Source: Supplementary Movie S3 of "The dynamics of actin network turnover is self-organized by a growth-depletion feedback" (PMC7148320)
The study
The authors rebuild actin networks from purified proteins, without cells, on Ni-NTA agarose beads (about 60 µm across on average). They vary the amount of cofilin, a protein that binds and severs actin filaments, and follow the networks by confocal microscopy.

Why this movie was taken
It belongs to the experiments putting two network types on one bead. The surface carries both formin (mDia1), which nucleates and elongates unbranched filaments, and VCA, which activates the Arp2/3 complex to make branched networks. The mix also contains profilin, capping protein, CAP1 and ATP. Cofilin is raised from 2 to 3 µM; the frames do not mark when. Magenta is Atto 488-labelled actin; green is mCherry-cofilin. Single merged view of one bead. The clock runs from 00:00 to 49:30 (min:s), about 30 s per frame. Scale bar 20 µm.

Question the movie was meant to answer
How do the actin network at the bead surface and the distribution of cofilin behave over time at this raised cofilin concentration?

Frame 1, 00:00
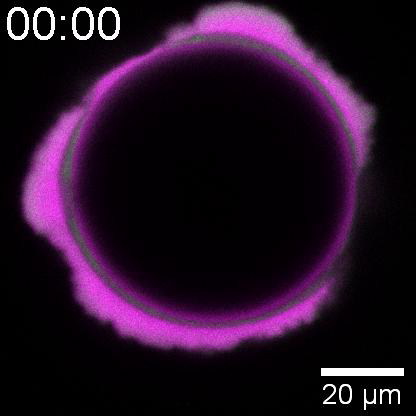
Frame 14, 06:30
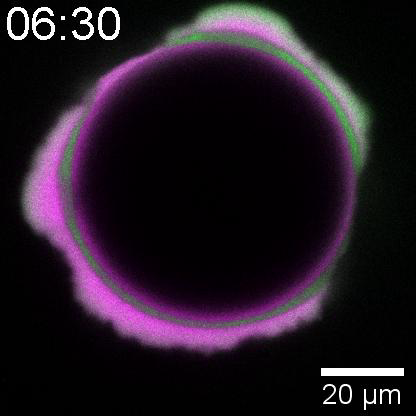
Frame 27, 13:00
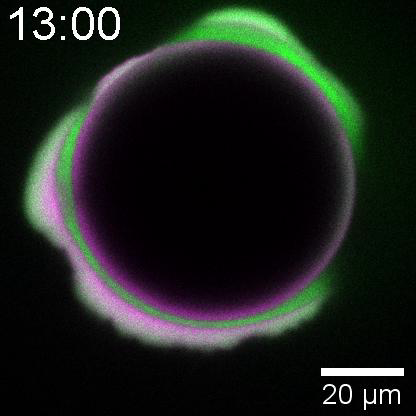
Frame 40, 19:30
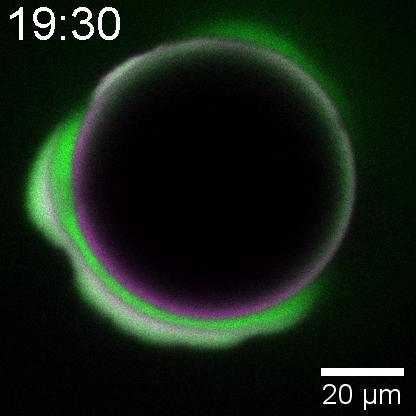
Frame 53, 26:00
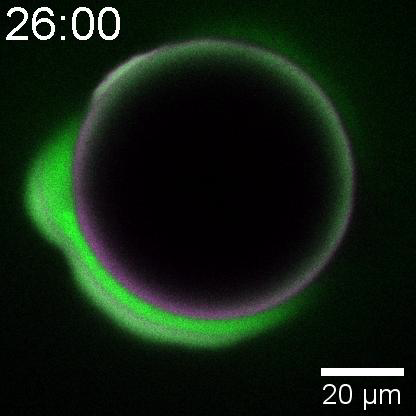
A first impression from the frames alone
The cofilin-to-actin signal ratio rises too far for simple one-to-one decoration unless starting occupancy was very low. Seen (values from the earlier notes): the crescent ends with about a tenth of its starting actin signal and nearly twice its starting cofilin signal, so the ratio rises nearly 20-fold. Known: cofilin binds at most about one per actin subunit. Inference: if both signals were linear, with constant labelled fractions, starting occupancy could be no more than about 5%, which seems low for a network already in 2 µM cofilin. Either decoration really was that sparse, bound mCherry-cofilin strongly quenches Atto 488, labelled actin is lost in preference to unlabelled actin, or the added cofilin has a higher labelled fraction. The answer decides how much actin loss is real and whether the crescent is a sparse or a hidden dense mesh.

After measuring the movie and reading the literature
Cofilin signal per actin rises many-fold from sparse start
On one bead, as a dense actin shell is taken apart, the cofilin signal per unit of actin signal rises in all 112 patches measured (8- to 35-fold), which is best read as a shell that began with little cofilin on it and later lost most of its actin, although moderate dimming of the actin dye by cofilin is not excluded.

When cofilin is raised from 2 to 3 µM, the dense actin shell on this bead first gains cofilin and then fades in actin. The first reader noticed that the two signals diverge too far for one-to-one decoration unless the shell began nearly bare. The numbers hold. In the middle of the lower crescent, actin falls from 212 to 17 counts while cofilin goes from 57 to 118, passing through 172. The ratio rises more than 5-fold in 112 of 112 patches and more than 10-fold in 104 of 112 (range 8 to 35). All come from one bead, and no other movie repeats the experiment.

Saturation is excluded and the rim under the lower crescent is nearly steady, though the rim dims elsewhere. Precision is limited because both channels are clipped to zero in most background pixels at the start. Assumed offsets bring the central ROI from 25-fold to about 11-fold; a crosstalk correction takes it to about 40-fold. Without quenching, starting occupancy is then at most about 2.5–9%.

Such sparseness is not odd. The source paper says the formin network soaks up cofilin and the shell at 2 µM is bare except at its tips. In Movie S1, at a constant 2 µM, the ratio already differs about ten-fold from bead side to outside. Local depletion is also reported for Arp2/3 networks (PMC6417862).

Could mCherry on cofilin be dimming Atto 488 and hiding a dense mesh? This cannot be settled without bleaching, lifetime or calibration data. Two indirect tests bear on it. In the first five minutes cofilin rises by a third with no change in actin (3 of 3 overlapping ROIs). And if decorated actin kept only a tenth of its brightness, 102 of 112 patches would need over 10% more labelled actin during disassembly; at three tenths, none would. Against this, integrating over the crescent's depth, which removes contraction, allows a fifth, and with a higher late ratio nearly a tenth. Late saturation, which the test assumes, is seen in only 51 of 112 patches. So only very strong quenching is disfavoured. If decorated actin keeps 30–100% of its brightness, the shell starts 4–12% occupied and ends with 8–26% of its actin.

Seen: the ratio rise, its order in time, the fading of actin. Inferred: sparse decoration and real loss. Untested: quenching, labelled fraction of added cofilin, fragments held in the late crescent. I found no paper on this dye pair dimming; the search was limited to open titles and abstracts. What remains new is a ratio the paper did not plot and a weak limit on quenching.

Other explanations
Strong quenching of Atto 488 by mCherry (q below about 0.2), hiding a much denser mesh: about 15%. For: the dyes' spectra overlap (established knowledge); actin dips where cofilin peaks in the inner ring; the depth-integrated test allows q=0.2 and, with a higher late ratio, nearly allows 0.1. Against: no early actin loss while cofilin rises; at q=0.1, 102 of 112 patches need over 10% labelled mass gain.
Added cofilin more strongly labelled, or dark bound cofilin exchanged for mCherry-cofilin, as main cause: about 10%. For: I found no labelled fraction in the passages read; green background rises 0.3 to 9 counts, though clipping makes that fold unusable. Against: Movie S1's range needs no step. No direct test possible.
Preferential loss of labelled actin: about 3%; no evidence seen, no test possible.
Bleaching, saturation, gain or display change as main cause: about 4%. No saturation, lower rim nearly steady; assumed offsets still leave 11-fold.
Cofilin held in the late, smooth crescent apart from filaments (fragments, cofilin-bound monomer): not excluded, about 3% as main cause; untested, and it would break the 1:1 ceiling.

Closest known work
PMC7148320 (source, opened) is the nearest: same beads and the same claim of a cofilin-poor network at 2 µM that becomes decorated and lost at 3 µM. Left as new: the size of the ratio rise on this bead and a weak limit on quenching.
PMC6417862 (opened, passages): Arp2/3 networks with Alexa 568 actin and Alexa 488 ADF/cofilin; new network starts free of cofilin, bound cofilin builds up, free cofilin is depleted by as much as 50%. Same principle; no formin, other dyes, no cofilin step.
PMC10949937 (opened, passages): 10% Alexa 488 actin with mCherry-cofilin-1, cofilin normalised by actin signal, on single filaments and bundles. The passages returned do not mention quenching, which is not proof of absence.
PMC4443854 (opened, passages): Cy3-cofilin builds up slowly on Oregon Green actin and severs at bare/decorated boundaries. PMC6876572 (opened, passages): cofilin and CAP depolymerise filaments; nothing on quenching returned. PMC5071871 (abstract only): cofilin-mCherry clusters on filaments.
No paper on mCherry-cofilin dimming Atto/Alexa 488 actin was found; the search covers titles and abstracts of open papers only.

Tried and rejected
My first bound (q below 0.3 disfavoured) was withdrawn: the depth-integrated test fits q=0.2 with 2–4% growth (late ratio 7) and leaves only q near 0.1 disfavoured. My statement that ratios level off was narrowed: 51 of 112 patches are level, 49 rising, 12 falling. Strict zero-growth bound was noise-sensitive: 48 of 112 patches gave no value. Hidden offsets work both ways: they lower the fold but make strong quenching harder, with q=0.1 needing 44–56% growth. Movie S1 was not used for mass balance because its network grows. Opening PMC5505867 failed.

